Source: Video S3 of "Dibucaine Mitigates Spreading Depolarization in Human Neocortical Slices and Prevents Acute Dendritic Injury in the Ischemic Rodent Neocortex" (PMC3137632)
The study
The authors use live human neocortical slices and mouse cortex to test whether dibucaine, a local anaesthetic and sodium channel blocker, changes the response of brain tissue to simulated ischemia.

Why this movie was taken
It is one of three matched movies of slices from the same patient (#7, a 7-year-old girl): untreated, 1 µM dibucaine and, here, 10 µM dibucaine. This 400 µm slice was pretreated for 1 h with 10 µM dibucaine, then superfused at 34°C with 100 µM ouabain (a Na+/K+-ATPase inhibitor, used as chemical ischemia for 15 min) plus 10 µM dibucaine. There is no fluorescent marker: near-infrared light passes through the slice (2.5× objective), and a control image is subtracted from each later image. Pseudocolour shows the change in light transmittance; blue to yellow means elevated transmittance, read as cell swelling. Single panel, opening with a title card. The printed clock is in minutes; time 0 is the start of ouabain. Each image averages 128 camera frames taken at 30 Hz (about 4.3 s). Scale bar 1 mm.

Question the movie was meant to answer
With 10 µM dibucaine present, does light transmittance change in the slice during ouabain exposure, and if so when, where and how strongly?

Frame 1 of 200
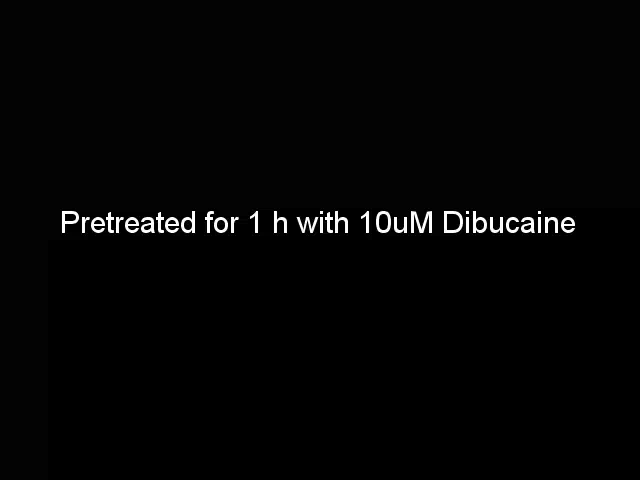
The system is a living slice of a child's neocortex, in which neurons, astrocytes and their densely packed dendrites and axons share a narrow extracellular space. The Na+/K+-ATPase normally spends much of the tissue's ATP pumping Na+ out and K+ in, which holds membrane potential and cell volume steady. Ouabain blocks that pump directly, imitating the energy failure of ischemia. In other cortical slices, the resulting K+ build-up and inward currents can tip neurons into near-complete depolarization that spreads through gray matter at millimetres per minute (spreading, or anoxic, depolarization). Ions and water then enter the cells, and the swollen tissue scatters less light, so more near-infrared light passes through.

Dibucaine blocks voltage-gated Na+ channels, one route for Na+ entry. The test is whether 10 µM prevents, delays or weakens that response, or leaves it unchanged; at this dose it may also act on other targets. Transmittance reports swelling only indirectly, and does not measure voltage.

The tissue is not yet visible: the title card states only that the slice had 1 h of 10 µM dibucaine, probably long enough for drug to penetrate its 400 µm thickness. Its baseline and response remain to be seen.

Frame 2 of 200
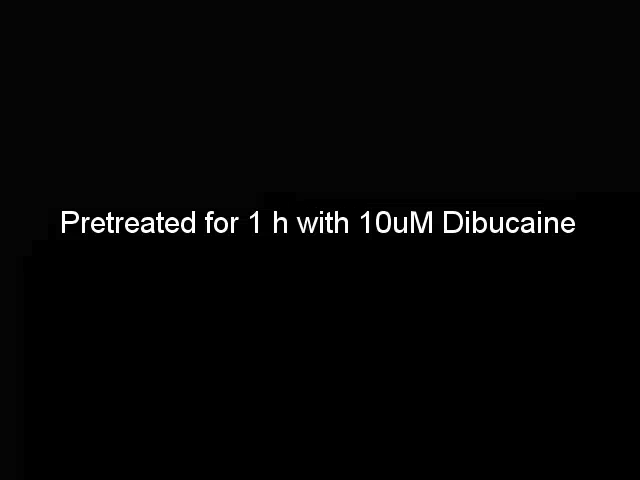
The cortical slice is still out of view: the title card continues, so this interval tells us nothing about whether its cells have begun to swell or depolarize. No time has passed on the experiment's clock, which has yet to appear, and the slice's response to ouabain remains untested.

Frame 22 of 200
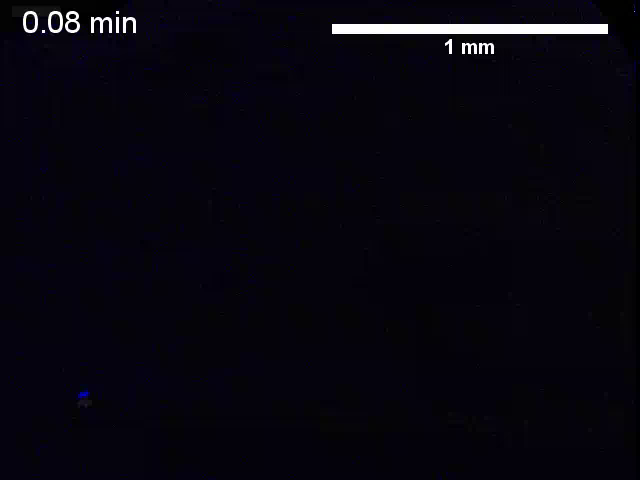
The cortical tissue comes into view about 5 s after ouabain starts (0.08 min) and is still at its resting volume: across more than 2 mm of slice, transmittance barely differs from the control image. This is expected whether or not dibucaine works. Ouabain must first wash into the chamber, diffuse through 400 µm of tissue and bind the pumps. Even then, the cells' stored Na+ and K+ gradients probably hold membrane potential while K+ slowly builds up outside; in other slices, depolarization follows ouabain only after minutes. The flat signal is therefore a baseline, not evidence of protection.

A single speck, only tens of micrometres across, differs from its surroundings. It is too small and isolated to be a swelling front, and is more likely a local mismatch with the control image, though it is worth checking whether anything spreads from it. Because subtraction removes the resting anatomy, cortical layers cannot be identified here.

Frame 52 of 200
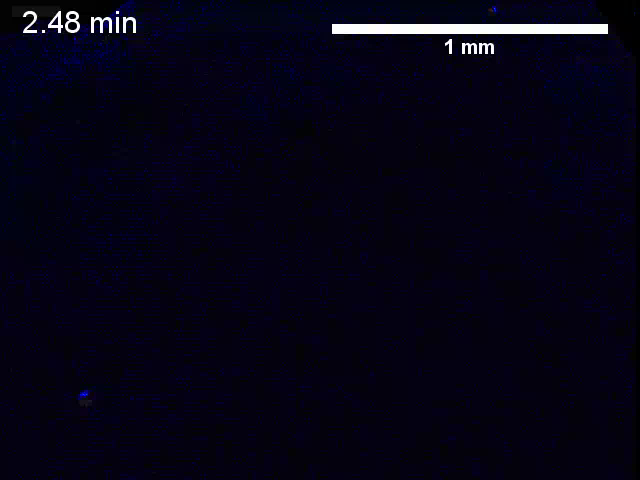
Two and a half minutes into ouabain, the slice's cortical cells are still holding their volume: no region has brightened, no front crosses the tissue, and transmittance in both superficial and deeper cortex is flat to within noise. A very faint rise is present near one corner, but it lies mainly beyond a thin line that is probably the pial surface, so it is more likely meninges, bath or slight movement than swelling neurons or astrocytes. Paired rises and falls along that line, together with a compression refresh at 2.48 min, weaken any reading of it as early swelling.

Ouabain is probably still penetrating and binding, with K+ leaking out faster than the remaining pumps can return it. Dibucaine may be limiting Na+ entry, but the latency is still too short to credit it with protection. The isolated speck has stayed put without recruiting its neighbours, supporting a local mismatch rather than an initiation site.

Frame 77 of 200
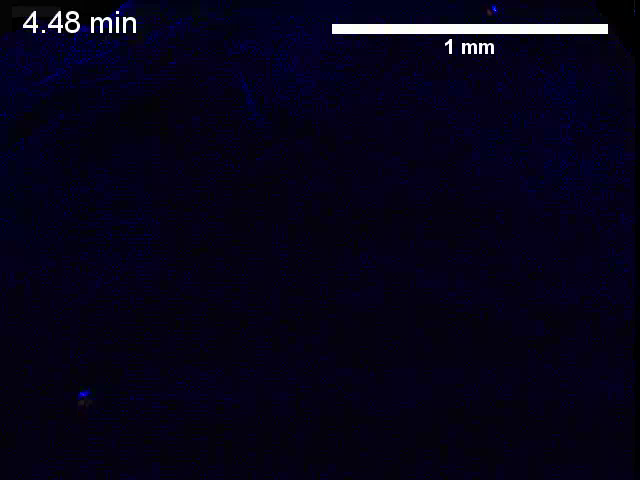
The slice's cells have still not undergone spreading depolarization, as far as transmittance can show, but superficial cortex has now begun to respond weakly. After little change until about 3.8 min, transmittance rises slightly in two diffuse zones by 4.48 min: one just beneath the tissue surface, the other farther along the cortex and reaching several hundred micrometres inward. The rise is patchy and remains far below a strong swelling signal, with no sharp front crossing the cortex.

Its gradual growth inside the cortex makes slight swelling more plausible than before. Probably K+ released as the pumps fail is being taken up by astrocytes, with water following, while most neurons stay polarized. A thin oblique streak has also emerged beside the first zone, perhaps the wall of a blood vessel. With paired bright and dark edges nearby, it could instead mean the tissue has moved slightly relative to the control image. The quiet interior is compatible with dibucaine delaying depolarization, but only the matched untreated slice can show that.

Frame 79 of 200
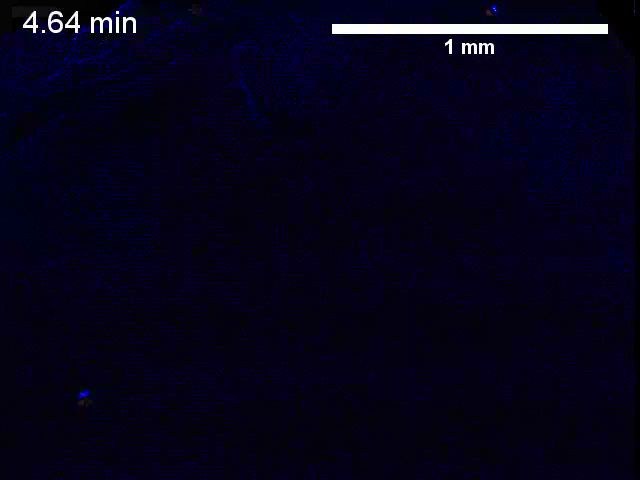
The slice's cells show no measurable new swelling in these 10 s (4.48 to 4.64 min): the faint marginal rise holds its place and strength to within frame-to-frame flicker, and the interior stays near baseline. The interval is short, but a spreading depolarization moving at the 2 to 3 mm per minute typical of other cortical slices would have covered about 0.3 to 0.5 mm, and no such advance is visible. Any front therefore has yet to start in this field, or is too weak to register optically.

Underneath, K+ is probably still accumulating outside the cells as ouabain blocks more pumps, without setting off the runaway inward current. A tiny mismatch has appeared at the tissue margin, but nothing spreads from it, so it is more likely slight edge movement than an initiation site.

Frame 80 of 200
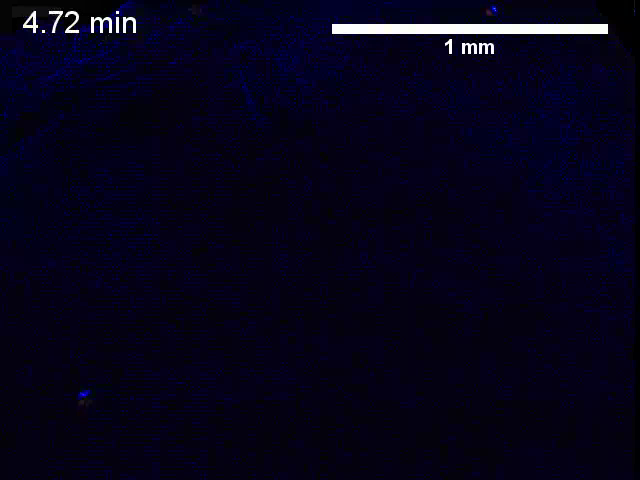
The slice's cells hold their volume over these 5 s (4.64 to 4.72 min): transmittance stays faintly raised along the margins and near baseline in the interior, and the differences between the two images are no larger than flicker. At the 2 to 3 mm per minute typical of other cortical slices, a spreading depolarization would advance only about 0.2 mm in this time, so the absence of a strongly brightened region anywhere is more telling than the lack of movement.

Most neurons have therefore probably not yet entered the runaway phase in which Na+ and water flood in, although ouabain should still be blocking pumps and letting K+ build up outside. Dibucaine may be helping to hold off that threshold, but a quiet image at this latency cannot separate protection from a response that is simply still to come.

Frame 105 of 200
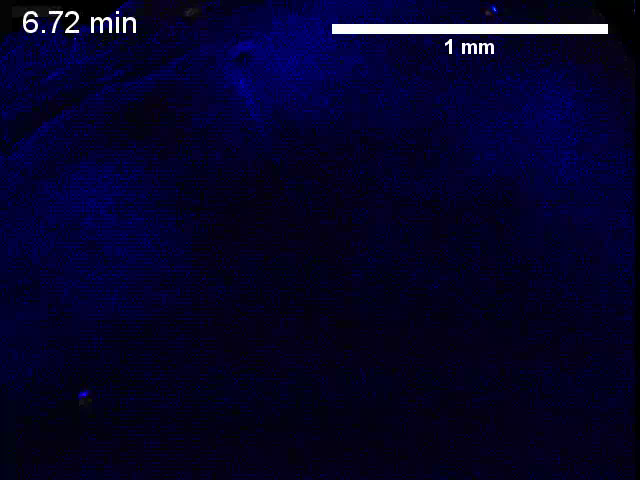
The slice's cells are probably now swelling in a regional pattern. Transmittance rises in three diffuse patches, each a few hundred micrometres wide, lying in an arc in superficial cortex: two are discernible by about 5 min and the third by about 5.4 min, and all are clear after 6 min. The middle patch lies within about 0.2 mm of the tissue surface, whereas one flank is centred about 0.3 mm down; deeper tissue stays near baseline. Their separate, sustained growth makes an illumination shift or compression a weaker explanation than in the earlier notes.

The patches intensify largely in place. At 2 to 3 mm per minute, a spreading front would have crossed more than 1 mm since 6.08 min, so this is not yet classical propagation. The arc may be superficial gray matter where K+ is building up fastest, with astrocytes swelling as they take it up; alternatively, it could be several weak foci of early depolarization. Sharper paired edges at the margin suggest slight tissue movement, perhaps caused by swelling. The signal is still low, but dibucaine has probably not abolished the response to pump block.

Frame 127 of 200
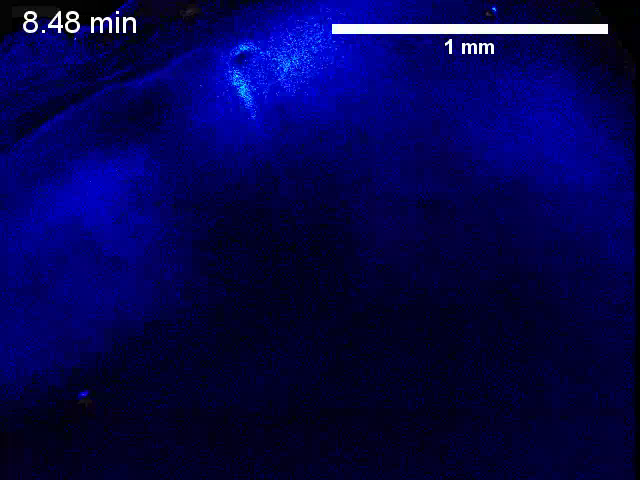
The slice's cells are now swelling more strongly, and the rise steepens after about 7.6 min, as if K+ release and ion entry were beginning to feed each other. All three patches intensify where they began. The middle one is strongest: from about 7.9 min, a streak roughly 0.25 mm long beside a small dark spot climbs first, then the tissue next to it. The streak could be swelling astrocyte endfeet along a penetrating vessel, though slight tissue movement could exaggerate it.

A faint rise is starting to link the patches, but their inner borders advance little, while a front at 2 to 3 mm per minute would have crossed the whole field. This looks like several regions responding nearly independently, either by gradual swelling or by weak, poorly propagating depolarization. The interior stays quiet, perhaps because it is deeper cortex or white matter. Dibucaine therefore has not abolished the response; whether it has delayed or confined it needs the untreated slice.

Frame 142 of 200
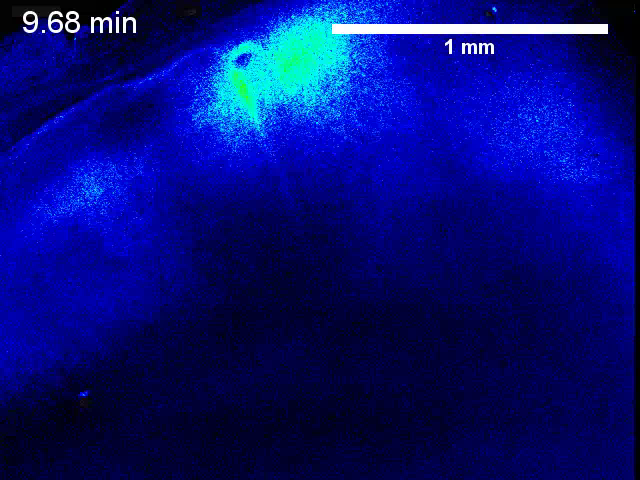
The superficial cortex is now swelling strongly at one focus. Between 8.48 and 9.68 min, the middle patch climbs steadily and merges with tissue around the neighbouring streak, forming a zone about 0.7 mm wide. Many cells there are probably losing their ion gradients and taking up Na+, Cl− and water, which suggests local depolarization rather than K+ uptake by astrocytes alone. Transmittance cannot confirm this.

The zone's borders advance about 0.15 to 0.2 mm inward and up to about 0.35 mm along the cortex, roughly ten times slower than a typical spreading depolarization, and part of that may simply be a graded rise crossing the display threshold. The flanking patches also strengthen in place, one slightly before the other, with weaker tissue between, so nearly independent regional responses still fit best. A faint line now continues inward from the streak, favouring a penetrating vessel; the dark spot brightens too but lags well behind its surroundings, so it could be the lumen partly covered by swelling tissue.

Deeper tissue remains near baseline. Dibucaine is thus not preventing substantial local swelling, though it may be slowing recruitment.

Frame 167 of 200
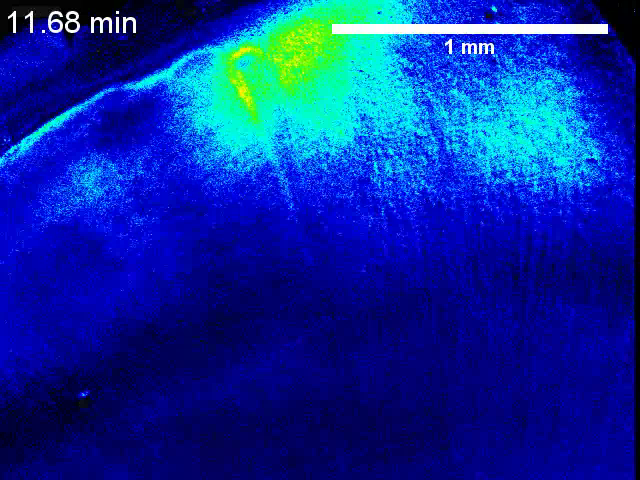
The superficial cortex is now recruiting a second large territory while its first focus reaches its peak. The focus beside the putative vessel widens to about 0.9 mm and intensifies until about 11.2 min; by 11.68 min its centre is already slipping back. One flanking patch climbs steeply, mostly before about 10.8 min, and then begins to level off. Weaker swelling between them fills in until they nearly join. The other flank rises only a little and stops by about 11 min, so local thresholds for losing ion gradients probably differ.

The main focus's borders advance only about 0.1 to 0.2 mm/min, and the flank rises mostly in place, so K+ diffusing between regions that are failing separately fits better than a typical spreading depolarization. Both swollen zones fade at a similar depth, suggesting confinement to upper layers. Fine striations running inward from the surface appear after 10.7 min; they may be bundles of apical dendrites or radial vessels, revealed by swelling or by tissue displacement, which the brightening pial margin also suggests.

The dark spot has now brightened further, weakening my lumen interpretation. Dibucaine has not stopped swelling from strengthening and expanding, although deeper tissue remains comparatively quiet.

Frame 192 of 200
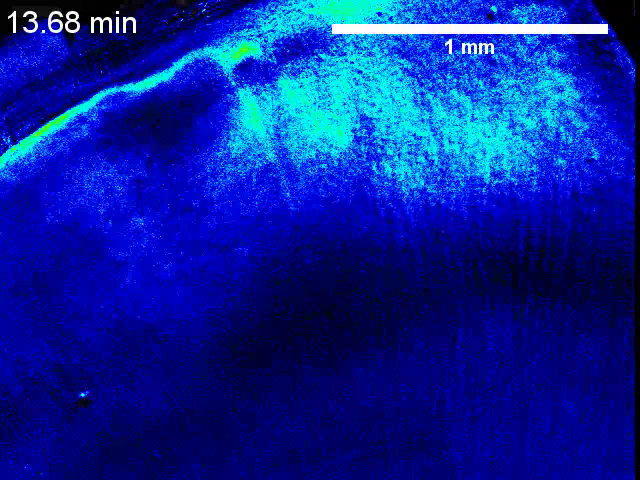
The first superficial focus to swell strongly is now reversing. Already past its peak as the interval opens, its transmittance falls fastest around 12 min and continues down, with loss greatest just beneath the pia, where two patches give up well over half of their peak signal by 13.68 min but remain above baseline. The weaker flank and the gap beside the focus also slip back. Ouabain is still present, so healthy volume recovery is unlikely. In other slices exposed to ouabain or oxygen-glucose deprivation, swelling after spreading depolarization gives way to dendritic beading, which scatters more light (PMC4011844). Beading of apical tufts could probably explain this reversal and would strengthen the case that the focus depolarized, although tissue movement could contribute near the brightening pial edge.

Meanwhile, the later flank keeps most of its raised transmittance and joins the remains of the focus, while tissue between them is still near its highest level, so this territory seems to be at an earlier stage of the same sequence. The deep border hardly advances, and some deeper tissue darkens slightly, for unclear reasons. Dibucaine has not prevented a strong regional response. The falling signal should not be read as rescue; it may mark injury.

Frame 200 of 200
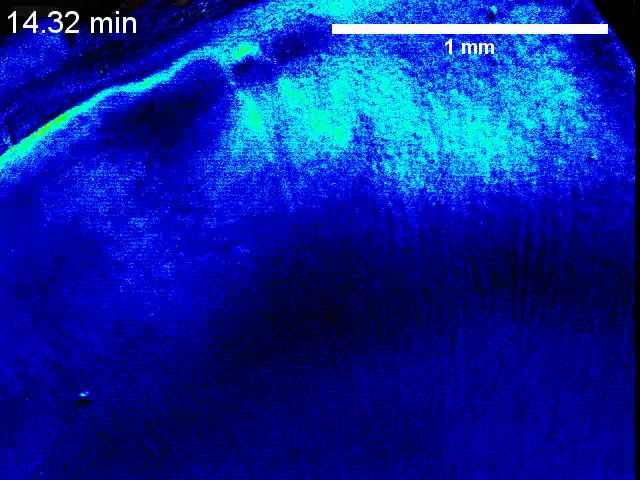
The superficial cortex ends the movie with its territories still at different stages. In these 40 s the reversal beneath the pia persists and deepens, leaving a zone about 0.4 mm across that has lost roughly 70 to 80% of its peak display signal but is still above baseline. The neighbouring zone, about 1.3 mm wide, holds its raised transmittance, so its cells probably remain swollen with their pumps blocked. Lasting loss of signal fits dendritic beading better than brief volume changes, but beads cannot be resolved here and tissue displacement remains possible. A faint rise deeper in cortex beside the weaker flank becomes a little more continuous, though fine line noise makes such weak changes unreliable.

Across the movie, dibucaine-treated tissue responded weakly from about 4 to 6 min, strongly from about 8 min, and mainly in upper cortex, with slow recruitment and no sharp front crossing the field. In the matched untreated slice (Video S1), strong brightening begins at about 5 min in a band deeper in the cortex, sweeps to the pia at roughly 1 to 2 mm/min, and starts to reverse before 6 min. Dibucaine therefore did not abolish swelling, but the response here came some 3 to 4 min later and spread several times more slowly. That fits slowed failure, although one slice per condition cannot prove it, and recovery after ouabain was not shown.

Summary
In cortex, the Na+/K+-ATPase sustains the ion gradients that set membrane potential and cell volume. Ouabain blocks it, so K+ should accumulate outside cells until Na+, Cl− and water enter and transmittance rises.

This dibucaine-treated slice stayed at baseline until about 3.8 min, then rose very faintly in superficial cortex. Three patches were evident by about 5.4 min and brightened nearly in place. The middle one steepened after about 7.6 min, was strong by 9.68 min and peaked at about 11.2 min, probably as cells there depolarized and swelled. One flank rose most steeply at about 10 min and levelled off by 12 min, and the two territories nearly joined. No sharp front crossed the field; borders advanced only about 0.1 to 0.3 mm/min.

From about 11.4 min the first focus reversed, fastest around 12 min. Just beneath the pia it had lost roughly 70 to 80% of its peak display signal by 14.32 min without reaching baseline, perhaps through dendritic beading, while its neighbour stayed raised. Deeper cortex changed little. Transmittance measures neither voltage nor beads directly.

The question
Yes: transmittance changes despite 10 µM dibucaine. It stays close to baseline through frame 80 (4.72 min), apart from a very faint rise from about 3.9 min. Three weak patches are clear in frame 105 (6.72 min), and one superficial focus becomes strong over frames 127 to 142 (8.48 to 9.68 min). The second territory is recruited by frame 167 (11.68 min), when the first is just past its peak, and reversal shows in frames 192 to 200. The response is regional and mainly superficial.

The matched untreated slice (Video S1) brightens strongly from about 5.0 min and fills most of its responding cortex within about 0.6 min, with a front moving at roughly 1 to 2 mm/min. Here the same display level is reached some 3 to 4 min later, fills in over about 2 min, covers less area and peaks lower. This fits a delayed, slower and somewhat weaker response with dibucaine. It rests on one slice per condition, with no numerical scale and no proof that the display scales match; tissue movement contaminates the margin, and the movie ends before 15 min of ouabain.

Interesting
1. Swelling strengthens in separate superficial patches rather than as a typical front; in the untreated slice it begins in a band deeper in the cortex and sweeps to the pia. Local thresholds may differ while dibucaine slows recruitment of neighbours, although uneven ouabain penetration could look similar. Strong signal fades within about 0.7 mm of the surface in both slices where this could be compared, so that depth limit need not be a drug effect. I am fairly sure of the pattern and unsure of the cause. K+-sensitive and DC-potential electrodes in and between patches, with and without dibucaine, would test it.

2. The first focus loses much of its signal while its neighbour stays raised. The untreated slice shows a similar subpial loss after its peak, so this looks like the usual sequel to the response rather than rescue. Swollen dendrites may have become beaded and scatter more light, as reported after ouabain or oxygen-glucose deprivation in rodent slices (PMC4011844). I am fairly sure of the reversal, except close to the moving pial edge, but unsure of beading. Two-photon imaging of labelled dendrites alongside transmittance would decide.

3. A streak visible from about 3.9 min lies beside a dark spot and continues inward, perhaps a penetrating vessel with swelling astrocyte endfeet. Confidence is low: it led the neighbouring tissue by only about 0.2 min when both became strong, the spot itself brightened with a lag, and displacement could contribute. Labelling vessels and astrocytes, with motion-corrected imaging, would test whether swelling begins there.

